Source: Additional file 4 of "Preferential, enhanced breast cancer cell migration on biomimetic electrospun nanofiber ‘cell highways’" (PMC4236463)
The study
The authors seed human mammary cell lines on electrospun polycaprolactone nanofibers, laid down either aligned or randomly oriented, and track single cells by time-lapse microscopy to test what fiber layout and a chemical gradient do to their movement.

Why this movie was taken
It is the example of MDA-MB-231 human breast cancer cells on aligned nanofiber with a gradient of the chemokine CXCL12, released from a small agarose gel at the edge of the culture well. Companion movies show this cell line on random and on aligned fiber. Cells were stained just before the assay with CellTracker Green CMFDA, a live-cell dye (green); the fibers are not labelled. Single panel, confocal time-lapse. Cells were given 2 h to adhere, then medium was added and imaging began: every 30 min for 24 h by the methods, which fits the 49 frames. No clock or scale bar is printed, and the directions of the fibers and of the gradient in the frame are not stated.

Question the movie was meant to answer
How do the shape and position of these cells change over time on aligned fibers with a CXCL12 source present, and does any movement have a preferred direction?

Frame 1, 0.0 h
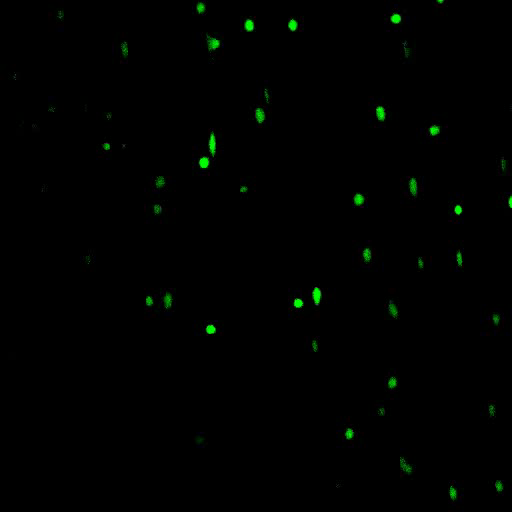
MDA-MB-231 cells are mesenchymal-like breast cancer cells that migrate singly, and here they sit on unlabelled polycaprolactone nanofibers. On aligned fibers in other studies, adhesions and actin bundles build up along the fiber, so the cell stretches and crawls along it in either direction (contact guidance). CXCL12 could add a bias: this line is known to carry its receptor CXCR4, whose Gi signalling can favour protrusion on the side facing the source. The movie tests whether cells merely shuttle along the fibers or drift consistently one way.

About two hours after seeding, the cells have attached but are only partly spread. Roughly forty lie scattered, mostly apart. Many are still compact and round, while others have become ovals or short spindles, the longest lying beside a round neighbour. Most elongated cells share nearly the same axis, which suggests that the fibers run that way and already guide spreading, though they cannot be seen. One cell has an irregular, broadened outline, probably an early protrusion.

CMFDA is trapped in the cytoplasm by live-cell esterases and thiol coupling, so it outlines cell bodies but may miss thin protrusions. Rounded cells tend to be brightest, probably because they are thicker; dye loading and focal depth also contribute. Direction of travel cannot yet be judged, nor can any response to CXCL12.

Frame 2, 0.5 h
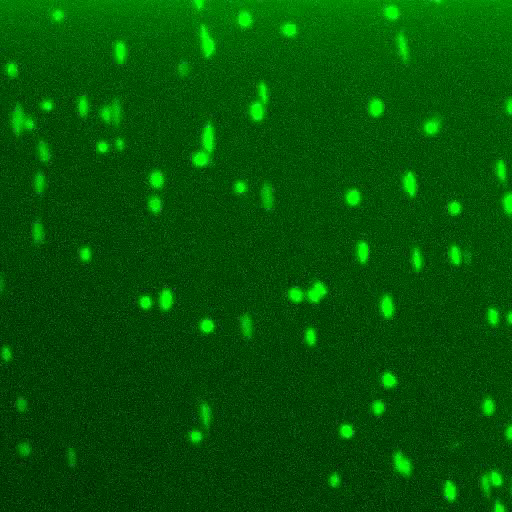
The cells have barely travelled in this half hour; they are still spreading and probing the fibers. Most are displaced together by the same small amount, as when the whole field shifts, so that common offset is not migration or a CXCL12 response. Beyond it, a few cells have slipped less than about a body length along the shared long axis, some one way and at least one the other. This fits early bidirectional contact guidance, with no collective bias yet.

The irregular cell now tapers along that axis, probably because adhesions and actin are stabilising its protrusion along the fiber. One oval cell has become a two-lobed pair; division, or a neighbour now resolved beside it, could explain this.

Brighter signal throughout, background included, points to changed detection rather than more dye. It reveals many dim cells, mostly also elongated along the axis, so the earlier count of forty was too low. The glow at one edge does not map unlabelled CXCL12.

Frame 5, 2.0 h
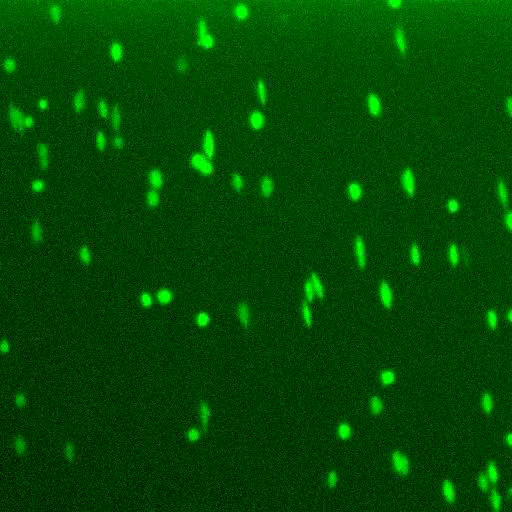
The cells are gaining traction on the fibers: polarity sharpens along the common axis before much distance is covered. Several round or oval cells have stretched into spindles, and the two lobes seen earlier are now two separate, elongated cells lying side by side. This fits adhesions and actin maturing along fibers, and probably respreading if the two are daughters.

Farther from the glowing edge, another cell has thinned and crawled about a body length along the axis toward the pair, while others, including one leaving its spindle neighbour, have slid the opposite way. Contact guidance still explains this; no shared CXCL12 bias is evident.

Spreading is reversible, as a few ovals have rounded up, through retraction or perhaps entry into mitosis. One round cell has become two abutting bodies, consistent with division, although a neighbour settling against it is possible. Three bright, compact cells disappeared abruptly, and another appeared only briefly. These were probably loosely attached cells carried off or out of focus, not migrating.

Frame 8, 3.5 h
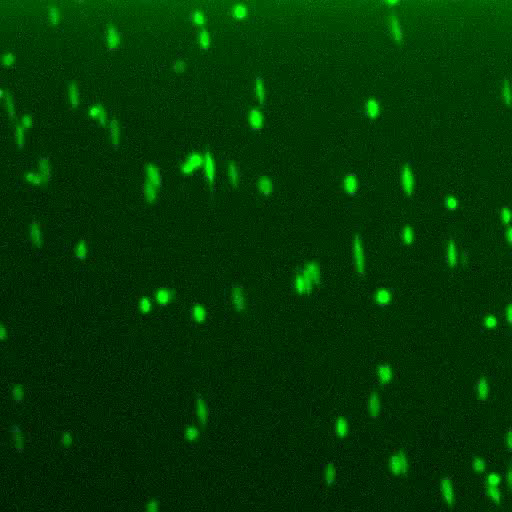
The cells now migrate as well as stretch, using the fibers as two-way tracks. The cell approaching the pair has crawled another body length along the shared axis until it lies alongside them, making three. Several isolated cells travel the same way, but others move oppositely, including a spindle that slips past a bulky two-lobed neighbour behind a thin tip, probably a protrusion pulling on fiber adhesions. Slightly more of the clear movers seem to follow the joining cell's direction, toward the glowing edge. Slow cells all creep the same way by about a tenth of a body length, as when the field itself shifts, so this small excess is not evidence of a CXCL12 bias.

Meetings are transient: one touching pair has come apart along the axis, and a broad, irregular body has resolved into two spindles drawing apart, so it was probably two overlapping cells, although division is possible.

Shape and speed are uncoupled. One long spindle barely moves, while another rounded up within half an hour and has stayed round for an hour, through adhesion loss or mitotic entry; no division has followed.

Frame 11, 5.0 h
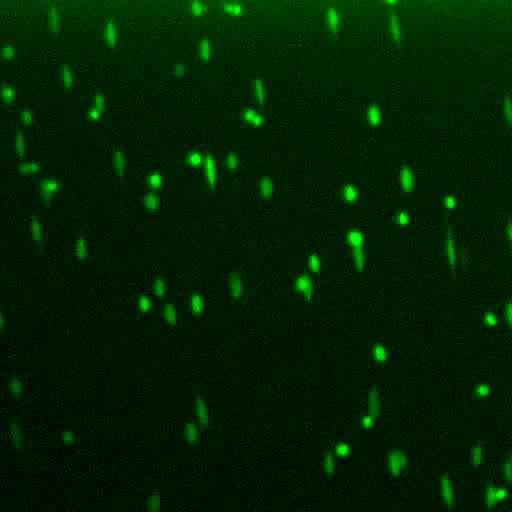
Some of the rounding now looks mitotic, which strengthens that earlier explanation. A bright, round cell beside a small neighbour became irregular, then split within an hour into two smaller bodies that drew apart and elongated along the shared axis, as expected when daughters re-adhere and respread on fibers. Two other round cells, one at the glowing edge and one several body lengths from it, became two-lobed in the last half hour, consistent with division. Both pairs lie largely across the axis and have not yet realigned.

Other cells shorten without dividing, while one spindle stretches markedly thinner, so fiber adhesion remains dynamic. The side-by-side trio has loosened, with one member slipping away along the axis. A round cell vanished just as a bright, round body appeared on a nearby spindle: probably a loose cell resettling, though contraction of the spindle's own body is possible.

Single cells still travel both ways, about a body length at most, so no CXCL12 bias is evident.

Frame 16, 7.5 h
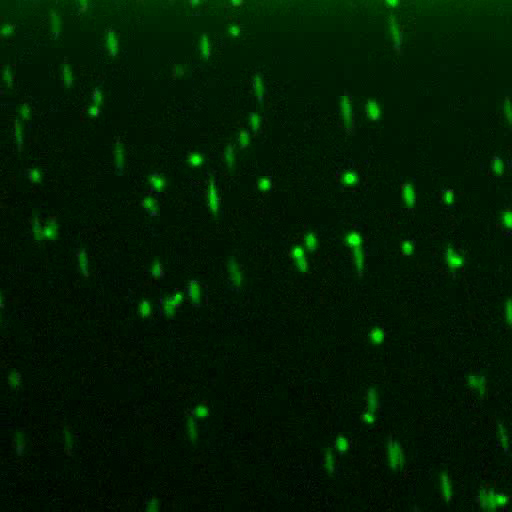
Sustained, directed crawling now stands out from local shuttling. One spindle near the glowing edge runs steadily away from it, covering nearly three body lengths along the shared axis without reversing. This suggests stable front-rear polarity, probably with actin protrusion and rear release coordinated along fibers. A broad, irregular cell creeps the same way until it lies beside a spindle, but several others move oppositely, so no CXCL12 bias is evident.

Both crosswise pairs from 5.0 h have separated and turned along the axis, and the pair farther from that edge has elongated too. This supports division followed by fiber-guided respreading.

Guidance is not absolute: a compact cell moves obliquely across the axis to meet a spindle that has shortened sharply. The two then shift together along the axis, so they are probably adherent. Elsewhere, one cell stretches and rounds again within an hour, while another has stayed round for an hour without dividing, so rounding alone does not indicate mitosis.

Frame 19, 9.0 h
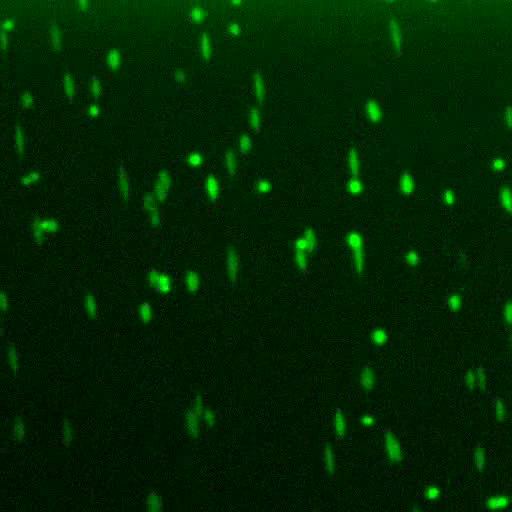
Persistent crawling continues, and a neighbour's contact does not simply stop it. One spindle advances about half a body length per half hour away from the glowing edge until it meets a round cell. Both then shift onward together, so the spindle may be pushing its neighbour, or the two may adhere.

Direction is still mixed. Several cells nearer that edge move away from it, while many farther away move toward it, including a spindle leaving a crowded cluster. Such opposing flows fit two-way fiber guidance better than a uniform CXCL12 bias.

The strongest new division candidate is a bright, round cell beside a spindle. It gives way within half an hour to two smaller, dimmer bodies that elongate along the axis, as respreading daughters would. Another round cell becomes a crosswise pair.

Adhesion also turns over: the longest spindle shortens sharply. An irregular body gives way to a compact cell farther along the axis and a faint patch, through rear retraction or separation of two overlapping cells.

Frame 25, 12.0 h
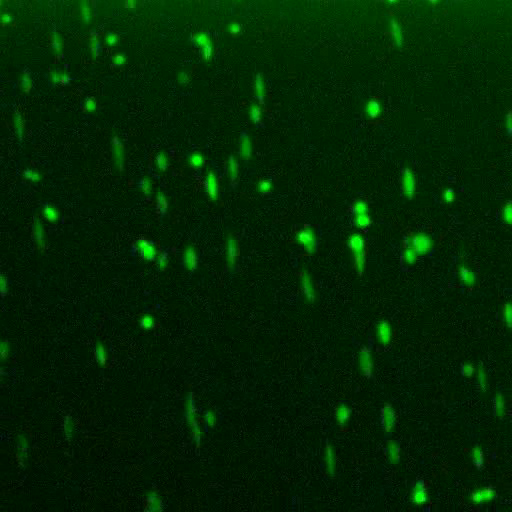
Division is now the clearest change, with its order visible in one cell. A spindle crawling toward the glowing edge rounds up by 10.5 h, stays bright and compact, then becomes a crosswise pair by 11.5 h, as expected when mitosis loosens fiber adhesion. A nearby round cell splits by 10.5 h into two bodies that separate along the axis but have not yet elongated. One large spindle resolves into two end to end without rounding, so overlapping cells parting is likelier there.

Persistence proves finite. The spindle behind the round cell advances with it until about 11 h, then rounds up near another cell, through adhesion loss or mitotic entry. Another spindle leaves its cluster away from the edge, stalls and backs up slightly.

Directions remain mixed, with some cells near the edge now moving toward it and one farther cell moving away. This weakens the opposing-flow pattern noted at 9.0 h, and still shows no CXCL12 bias. A large, bright body appearing abruptly by 11.5 h is probably a loose cell or clump settling.

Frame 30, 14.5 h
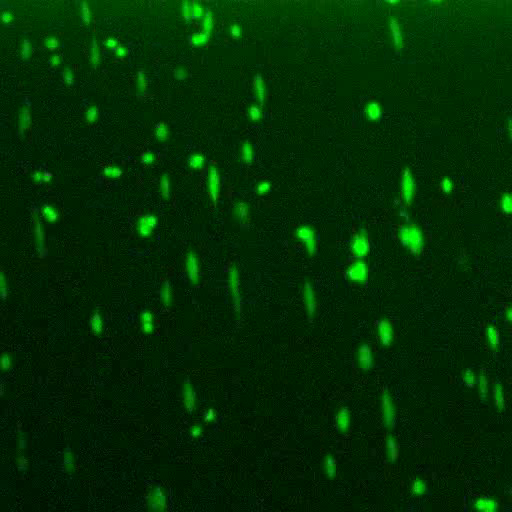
Cells are still dividing and crawling in both directions. A large spindle shortens, re-elongates, then becomes bright and compact by 14.0 h and a crosswise pair half an hour later. This suggests mitosis, with fiber adhesion fluctuating beforehand. Another round cell forms a pair along the shared axis by 13.0 h, so division need not be crosswise. The earlier crosswise pair near the glowing edge separates by less than a body length, one body toward the edge and the other slightly away: perhaps sisters polarising oppositely.

Polarity along a fiber can also flip without division. One spindle that had crawled away from the edge since about 8 h turns at about 12.5 h and heads back along nearly the same line.

The most persistent runner enters at that edge and crawls nearly three body lengths away from it. A spindle farther off also runs away, while several others move toward the edge, so there is still no clear CXCL12 bias.

The abruptly arrived body, now clearly a cell group, briefly resolves into a round cell and a branched one before gathering again. Nearby, irregular cells meet a tailed neighbour, whose tail is gone half an hour later, perhaps through contact-triggered retraction or independent rounding.

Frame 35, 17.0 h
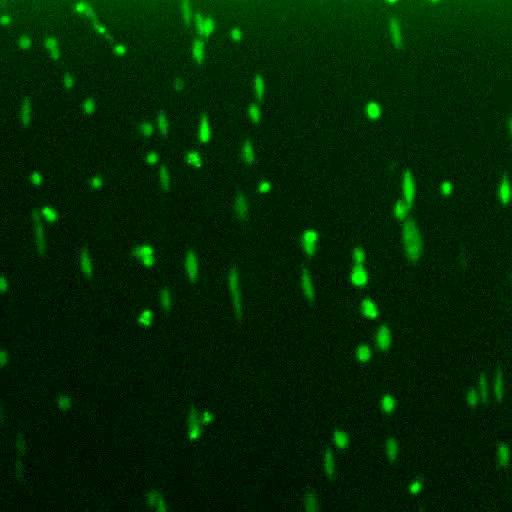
The cells are migrating over longer distances, and contact has mixed outcomes. One cell runs about four body lengths away from the glowing edge, slipping past a spindle on the way. A bright spindle heading toward that edge shortens beside a round neighbour, then re-elongates beyond it, probably as fiber adhesions reform. By contrast, a third cell stops its run away from the edge on reaching a round cell. Two isolated cells advance about two body lengths toward the edge, so direction is still mixed and no CXCL12 bias is evident.

Clusters are loosening: one cell leaves the large group, and a neighbouring clump releases a small cell while its main body spreads along the axis and dims, as thinning would produce. Nearer the edge, a thin, beaded strand links bodies obliquely, perhaps a stretched cell or tether, so fiber guidance is not absolute.

Two crosswise pairs become single compact bodies, so earlier two-lobed shapes alone were weak evidence of division; overlap, failed cytokinesis or loss of one cell could explain this.

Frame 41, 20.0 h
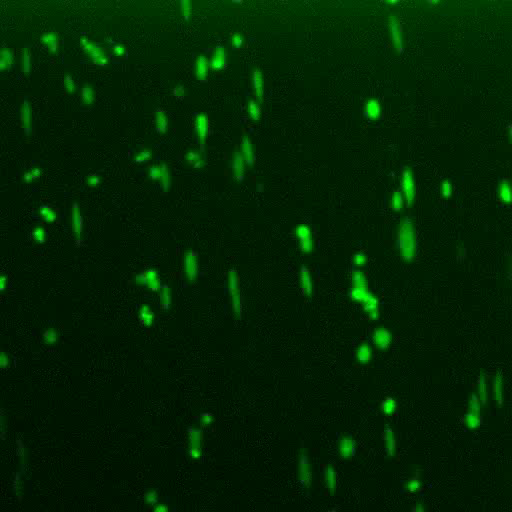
The cells show that a compact body can travel as far as a spindle. One of the two isolated cells already heading toward the glowing edge keeps going, for about four of its own short body lengths in 3 h. It is not steadily round: it alternates between round and short oval, and on average advances farther in the steps that end with it round. That fits repeated protrusion and rear retraction along a fiber, although protrusions that CMFDA misses or a partly amoeboid mode remain possible. Other farther cells also head toward that edge, roughly two clear moves toward it for each one away, while the nearer half is evenly split. This regional trend is not what a uniform CXCL12 bias would give.

Contractility is prominent. The oblique strand shortens into a thick rod and leaves its round end-neighbour separate, which supports a stretched cell or tether recoiling. One spindle extends toward a neighbour approaching from the edge, then shortens almost in place; another rounds up within the last half hour, probably through adhesion loss or mitotic entry. One merged pair shows two lobes again, so overlap or close contact explains it better than failed cytokinesis.

One cell crosses the axis obliquely to meet a slender neighbour, another exception to guidance. A compact cell fades over about an hour and a half while neighbours stay bright, through loss of focus on detachment or dye leakage at death.

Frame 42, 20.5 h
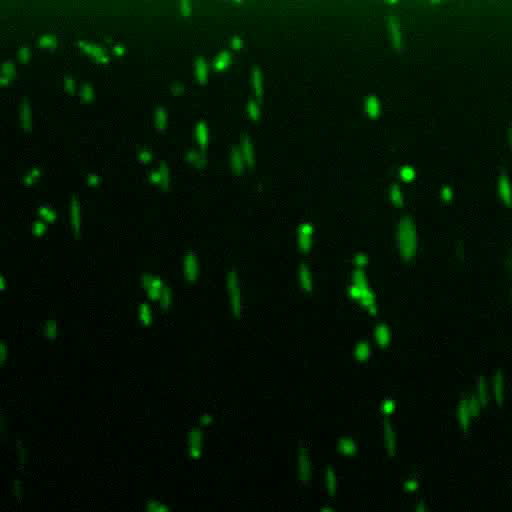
The cells mostly change shape rather than travel, and they do so in both directions, so fiber adhesion is still turning over late in the movie. A large spindle beside a smaller neighbour collapses within half an hour into a bright, round body near its former end facing the glowing edge. Adhesions probably released at the far end while contractile actomyosin drew the cell in; mitotic entry is also possible, but no division is visible. The small neighbour lengthens slightly and the broad cell beyond hardly changes, so this is a single-cell event.

The reverse occurs in the group farthest from that edge on the same side: a bright, round cell becomes a spindle along the axis, as respreading on a fiber would produce. It also dims, but the whole image darkens in this step, so its change of shape is the safer evidence. The compact runner lengthens from round to oval with only a small advance toward the edge, as in the extension phase of its crawl.

Displacements are under a body length: one spindle and a few compact cells shift toward the edge, others away, so no CXCL12 bias is evident.

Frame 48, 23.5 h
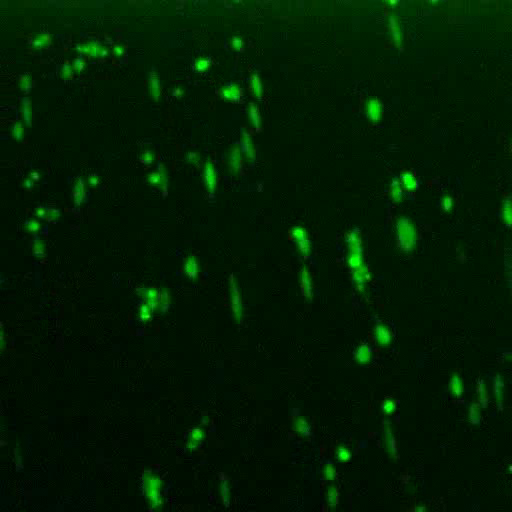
In the closing hours the cells still use the fibers as two-way tracks. The compact runner followed since about 14 h keeps going toward the glowing edge without reversing, about five of its own short body lengths in this interval, and reaches a small group. It still alternates between round and short oval, so this is one long, persistent run, not a series of different cells. Most clear movers in the far half also head that way, but several nearer that edge move away. This regional pattern faded between about 12 and 17 h and has returned in the far half; with the source direction unstated it is not evidence of a CXCL12 bias.

Contact may redirect cells: one spindle moves away from the edge until it touches the broad cell around 21.5–22 h, then backs up beside its round neighbour. Contact inhibition of locomotion or ordinary shuttling could explain this. That round neighbour is the spindle that collapsed at 20.5 h. It stays compact, widens across the axis and looks two-lobed by 22.5 h, which supports mitotic entry, but the lobes do not separate, so division remains uncertain.

The large group extends toward the edge while a thin oblique strand joins it to an oval cell behind, probably a retraction fiber or adhesive tether.

Fiber adhesion keeps turning over: one spindle rounds up at about 23 h, and another cell leaves a cluster rounded, then re-elongates.

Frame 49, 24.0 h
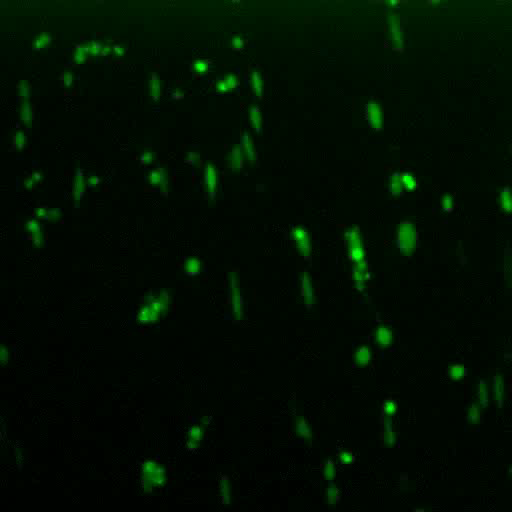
The cells end the movie as they have behaved throughout, switching between stretched and compact shapes while shuttling both ways along the fibers. Near the large group, an oval cell shifts toward the glowing edge by less than a body length and rounds up, and another oval rounds almost in place. Partial adhesion release with actomyosin contraction would explain both; mitotic entry is possible, but neither divides. Conversely, one spindle lengthens and thins toward that edge, probably by protruding along a fiber.

Two small neighbours near the edge part along the axis, one joining a short chain of cells and the other moving away. Elsewhere, one cell closes on its neighbour until they touch, and two clusters become more compact, suggesting cell-cell adhesion or contraction. The oblique strand persists faintly, but the whole image is dimmer, so its fading need not mean thinning.

Over 24 h, the cells show a strong axial preference with exceptions and no net drift of the field as a whole. Cells in the far half move toward the glowing edge on balance, by roughly one body length a day, and those nearer it slightly away. Such opposed regional trends are not what one uniform CXCL12 bias would give, and with the source direction unstated neither can be assigned to the gradient.

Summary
MDA-MB-231 cells grip nanofibers, stretch along them and crawl. Adhesions and actin aligned with the fiber probably drive this, and actomyosin contraction probably shortens cells when adhesions release. At 0 h many attached cells are compact, but most elongated ones already share an axis, presumably that of the unseen fibers. By 2–3.5 h more are spindles, and migration begins in both directions.

Longer runs follow: nearly three body lengths by 7.5 h and about four by 17 h. The longest are two neighbours that both turn toward the glowing edge between about 12.5 and 14 h and then keep going for about 10 h, one a spindle that had first run away from that edge, the other a compact cell. Other cells stall, back up or barely move. Shape stays reversible, with rounding and re-elongation to the end. Some rounding appears mitotic, most convincingly at 3.5–5 h and 9–12 h, when round cells give way to pairs; without a nuclear marker, division is inferred, and some two-lobed pairs later look single again. Contacts vary: cells slip past, stop, move on together or part. Late on, several cells gather in clusters or short chains, clear at 24 h, although earlier groups had loosened.

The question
The movie answers this partly. Cells switch between round, oval and spindle shapes, and both elongation and travel favour one axis: elongated cells stay strongly aligned throughout, and typical net displacement along the axis is about three times that across it. Oblique moves and strands are exceptions. The companion on aligned fiber shows similar two-way axial travel, while the one on random fiber shows only weak shared alignment and no such axis of travel, so the fiber layout accounts for it.

Along the axis, cells go both ways and the field as a whole has no net drift. There is a modest regional trend: cells in the far half move toward the glowing edge on balance (17 tracks shift clearly toward it, 7 away), and cells nearer it away (20 away, 9 toward), most clearly in the first 12 h. It fades at about 12–17 h and returns in the far half, and the aligned companion lacks it. One uniform CXCL12 bias would not send the two halves opposite ways, and the source and fiber directions are unstated, so I do not attribute it to CXCL12. In 3D collagen, this line did move up CXCL12 gradients [PMC3711811], so a weak bias could still be hidden here by few cells, small residual field shifts and interrupted tracks.

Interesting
1. Motility differs greatly between neighbours. A spindle near the glowing edge stays almost in place from 3.5 to 24 h, and a nearby round cell stays put, then elongates by 24 h, while others run several body lengths. Adhesion strength or local fiber contact could differ. The difference is clear, its cause unknown. Test: image labelled fibers and paxillin, and track single cells.

2. One compact cell travels toward the glowing edge from about 14 to 23.5 h without reversing, about fourteen of its own short body lengths. It alternates between round and short oval and on average advances most as it rounds, which suggests cycles of protrusion and retraction rather than steady amoeboid gliding. I am confident of the run, moderately sure of the cycle and unsure of the mode. Test: use a membrane or F-actin reporter at shorter intervals, and inhibit ROCK or Rac.

3. Some putative daughters separate and elongate along the axis, and one pair parts by less than a body length around 14.5 h. Division could thus reset polarity on a fiber, feeding two-way spread, although one spindle reverses at 12.5 h with no division. Confidence is low. Test: track lineages with H2B and a polarity marker, with and without CXCR4 inhibition.

